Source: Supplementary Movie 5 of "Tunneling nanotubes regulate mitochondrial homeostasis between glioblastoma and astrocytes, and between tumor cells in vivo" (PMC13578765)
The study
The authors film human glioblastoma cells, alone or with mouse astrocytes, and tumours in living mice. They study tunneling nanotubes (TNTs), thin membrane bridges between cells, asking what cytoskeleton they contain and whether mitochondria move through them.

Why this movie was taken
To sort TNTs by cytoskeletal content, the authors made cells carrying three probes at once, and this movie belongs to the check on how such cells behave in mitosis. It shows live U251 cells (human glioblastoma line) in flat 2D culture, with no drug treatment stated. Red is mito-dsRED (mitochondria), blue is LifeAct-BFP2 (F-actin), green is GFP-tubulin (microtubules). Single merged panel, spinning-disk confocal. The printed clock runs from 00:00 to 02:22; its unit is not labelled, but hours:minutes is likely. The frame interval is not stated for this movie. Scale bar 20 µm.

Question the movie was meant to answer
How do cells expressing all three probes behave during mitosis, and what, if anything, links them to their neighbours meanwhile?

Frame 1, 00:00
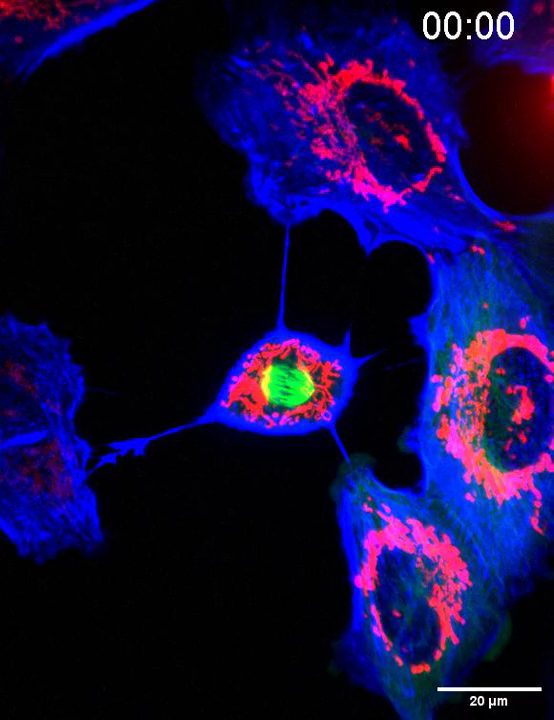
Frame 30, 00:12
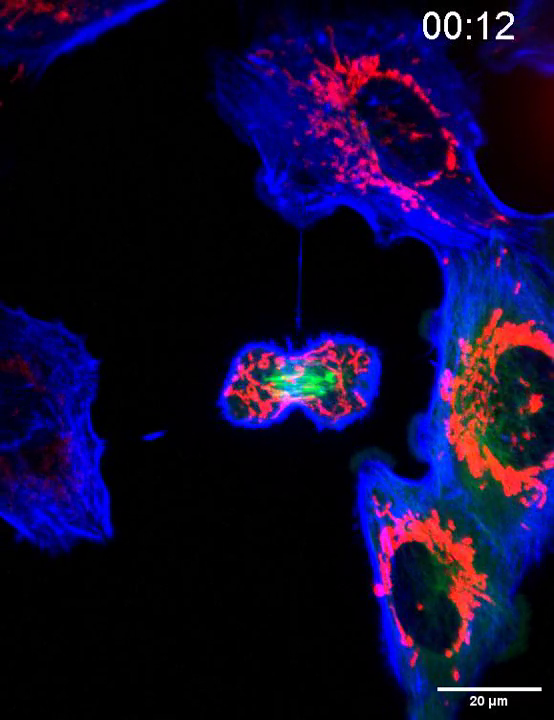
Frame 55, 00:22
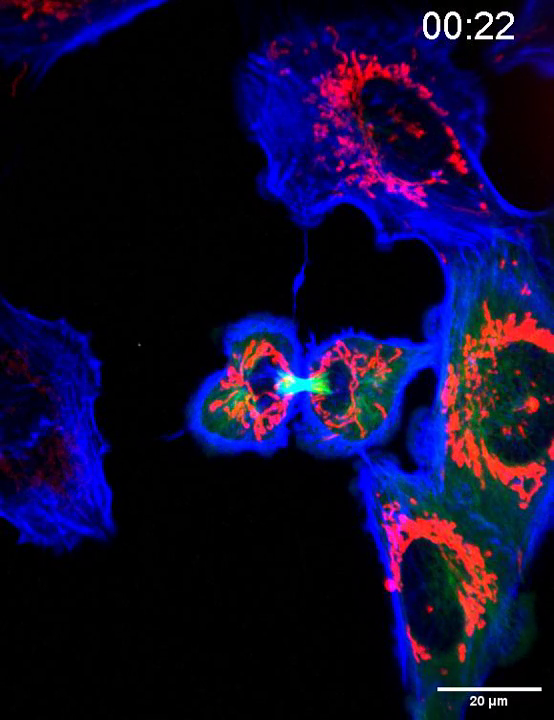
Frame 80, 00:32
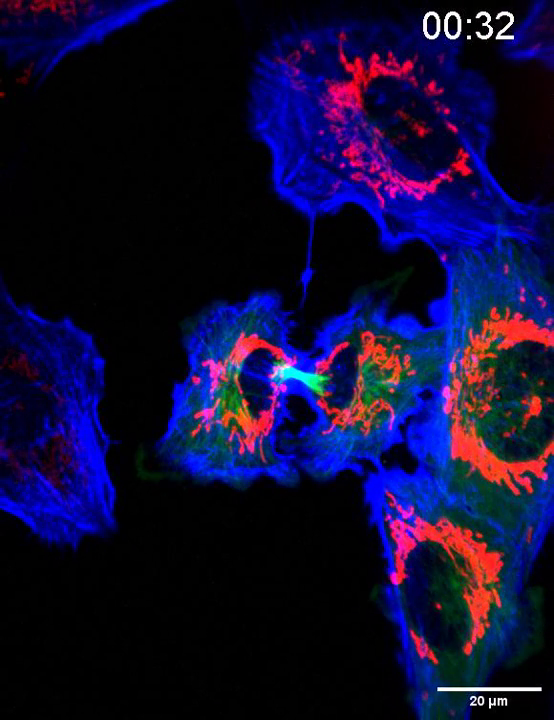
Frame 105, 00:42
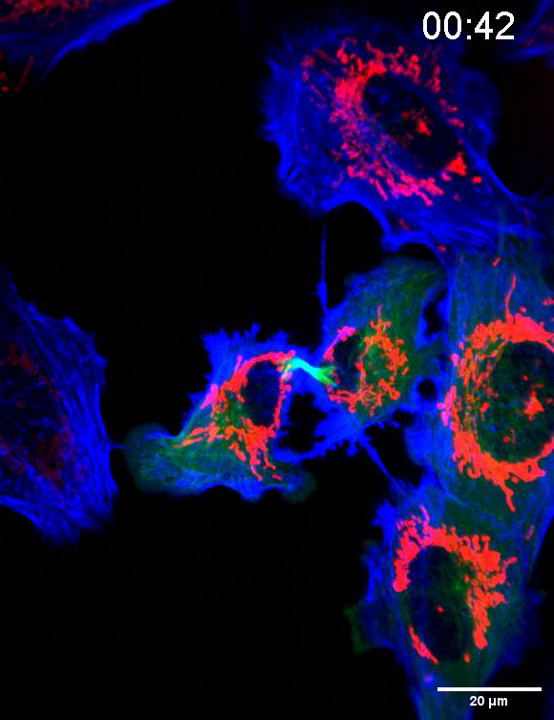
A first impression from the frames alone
One actin link outlasts mitosis, shifts sideways at both ends, and passes to one sister. Seen: the straight LifeAct process is present in metaphase, survives furrowing, stays straight while shifting about 5 µm sideways at 00:42–00:54, then dims strongly by 01:00 and is lost after about 01:10. At first its lower end lies over the cleft. From about 00:42 it meets and moves with the right daughter. The other mitotic links thin, fragment or are respread over. Inference: a taut process free of the substrate behaves more like a nanotube than a retraction fibre, so a connection may be handed to one daughter. Openness is untested, and LifeAct loss does not prove the membrane broke.

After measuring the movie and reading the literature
One actin thread outlasts division, switches sister cells
In the one filmed division, one of four thin actin threads on a glioblastoma cell stays visible through division, appears to end on one daughter and then the other, drifts sideways, and fades about 70 minutes after filming starts.

What is missing comes first. Whether this thread is a nanotube, is off the glass, is one unbroken tube or is open cannot be tested here: there are no z-sections, membrane label or tracer. The case is one division, and none of five other movies shows a second.

A U251 cell in metaphase has four clear actin processes. Three behave like retraction fibres: the left one breaks to a fragment by 10-12 min and is later respread over, and those on the right thin or are overrun. The upper one, running to a neighbour, can be followed in every distinct image to about 70 min, above the level of empty field.

The first reader's account needs three corrections. First, from about 16 to 40 min the thread is bent at a bright swelling that shifts some 7 µm away from the dividing cell. Second, it does not simply lie over the cleft until the right daughter meets it. It runs into the furrow at 14-20 min, ends on the left daughter's edge at 22-30 min, is free or over the gap at 32-34 min, and ends on the right daughter from 36 min (sister judged by eye). Third, most early movement is field drift. The shift at 42-54 min is real: 5.8 µm, against 0.9 µm or less for references. Both ends move, so the upper end travels along the neighbour's edge. In interphase Movie 3 a thread also moves sideways, but mainly at one end.

Several results count against a simple hand-over. The thread is dim and gapped at 12 min, doubled at 10 min and free-ended at 32 min, so it may have broken and been recaptured. Fading starts at the neighbour end and outpaces bleaching, but partial re-brightening at 64-68 min leaves focus change open. Loss of LifeAct does not show that the membrane broke.

The simplest account (inference, about 55%) is a thread largely free of the glass, met in turn by two respreading edges. An ordinary or partly detached retraction fibre remains a close rival. "Passes to one sister" is fair as a description of contact only.

The source legend says actin-based TNTs connect dividing and neighbouring cells; the passages read do not follow their fate, and Supplementary Fig. 2 was unavailable. The nearest paper opened describes one daughter inheriting the radial glial fibre; retraction-fibre respreading is also known. What is left is one example of a known kind, with an apparent switch of sister. Many divisions with membrane dye and z-stacks would test it.

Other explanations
(a) Ordinary retraction fibre or neighbour filopodium touched by chance during respreading, about 30%. For: three of four processes on the same cell behave this way, and daughters are known to respread along retraction fibres. Against: the sweep across bare substrate, though a partly detached fibre would do it too, so this shades into the best explanation.
(b) Break and replacement, about 12%: the lower contact is lost at 12 or 32 min and the neighbour's remaining process is caught anew by the right daughter. For: those gaps. Against: the upper shaft is continuous.
(c) Drift, bleaching or repeated frames, about 3%. Drift accounts for much of the 0-40 min movement but not 42-54 min; bleaching is too slow; repeated frames only set the 2-min step.
On the fading only: defocus is not excluded. Profile width stays near 4 px before the line is too faint, which does not favour it, but the re-brightening at 64-68 min does. In Movie 6 a tube is visible in transmitted light where little LifeAct is displayed (by eye), so absence of blue is not absence of a tube; that movie does not show a loss over time.

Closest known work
Nearest opened: PMC5290330 (passages). Radial glia keep their basal fibre through mitosis and one daughter inherits it; neuroepithelial cells retract it. Same: one thin process kept and ending with one sister. Differs: a tissue process, not a link to a neighbour, and no switch of sister.
PMC7614879 (passages): retraction fibres in mitosis and daughters respreading along them. Differs: substrate-bound, no neighbour link.
PMC6997949 (passages): embryo bridges born at division that persist through later mitoses. Differs: bridges between sisters.
PMC13410376 (passages): amoebal nanotubes are not division remnants; fate in mitosis not described there.
PMC13578765 (source, passages): states that TNTs link dividing and neighbouring cells.
PMC8781846 (abstract only): telophase bridges.
From memory, unread: a report of actin-based "mitotic nanotubes" between rounding cells and neighbours (Fykerud and colleagues, about 2016); two searches did not return it. 
Left as new, in one case: the apparent left-then-right change of contact and the sideways travel after furrowing.

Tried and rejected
Automatic left/right distances failed because the swelling was taken for a cell. The repeat gives the end position but cannot assign the sister, and stopped with an error after 54 min; contact was judged by eye in a check. Early displacement was rejected as evidence of sliding because the field drifts. My first draft said that Movie 3 shows sliding at both ends and Movie 6 shows LifeAct loss: rechecked against checks, Movie 3 mostly pivots about its upper end and Movie 6 shows little LifeAct on the middle of the tube from the start; both claims are withdrawn. The thicker actin contact between right daughter and upper cell near x 395 after about 64 min lies about 38 px to the right and was not counted as continuation.

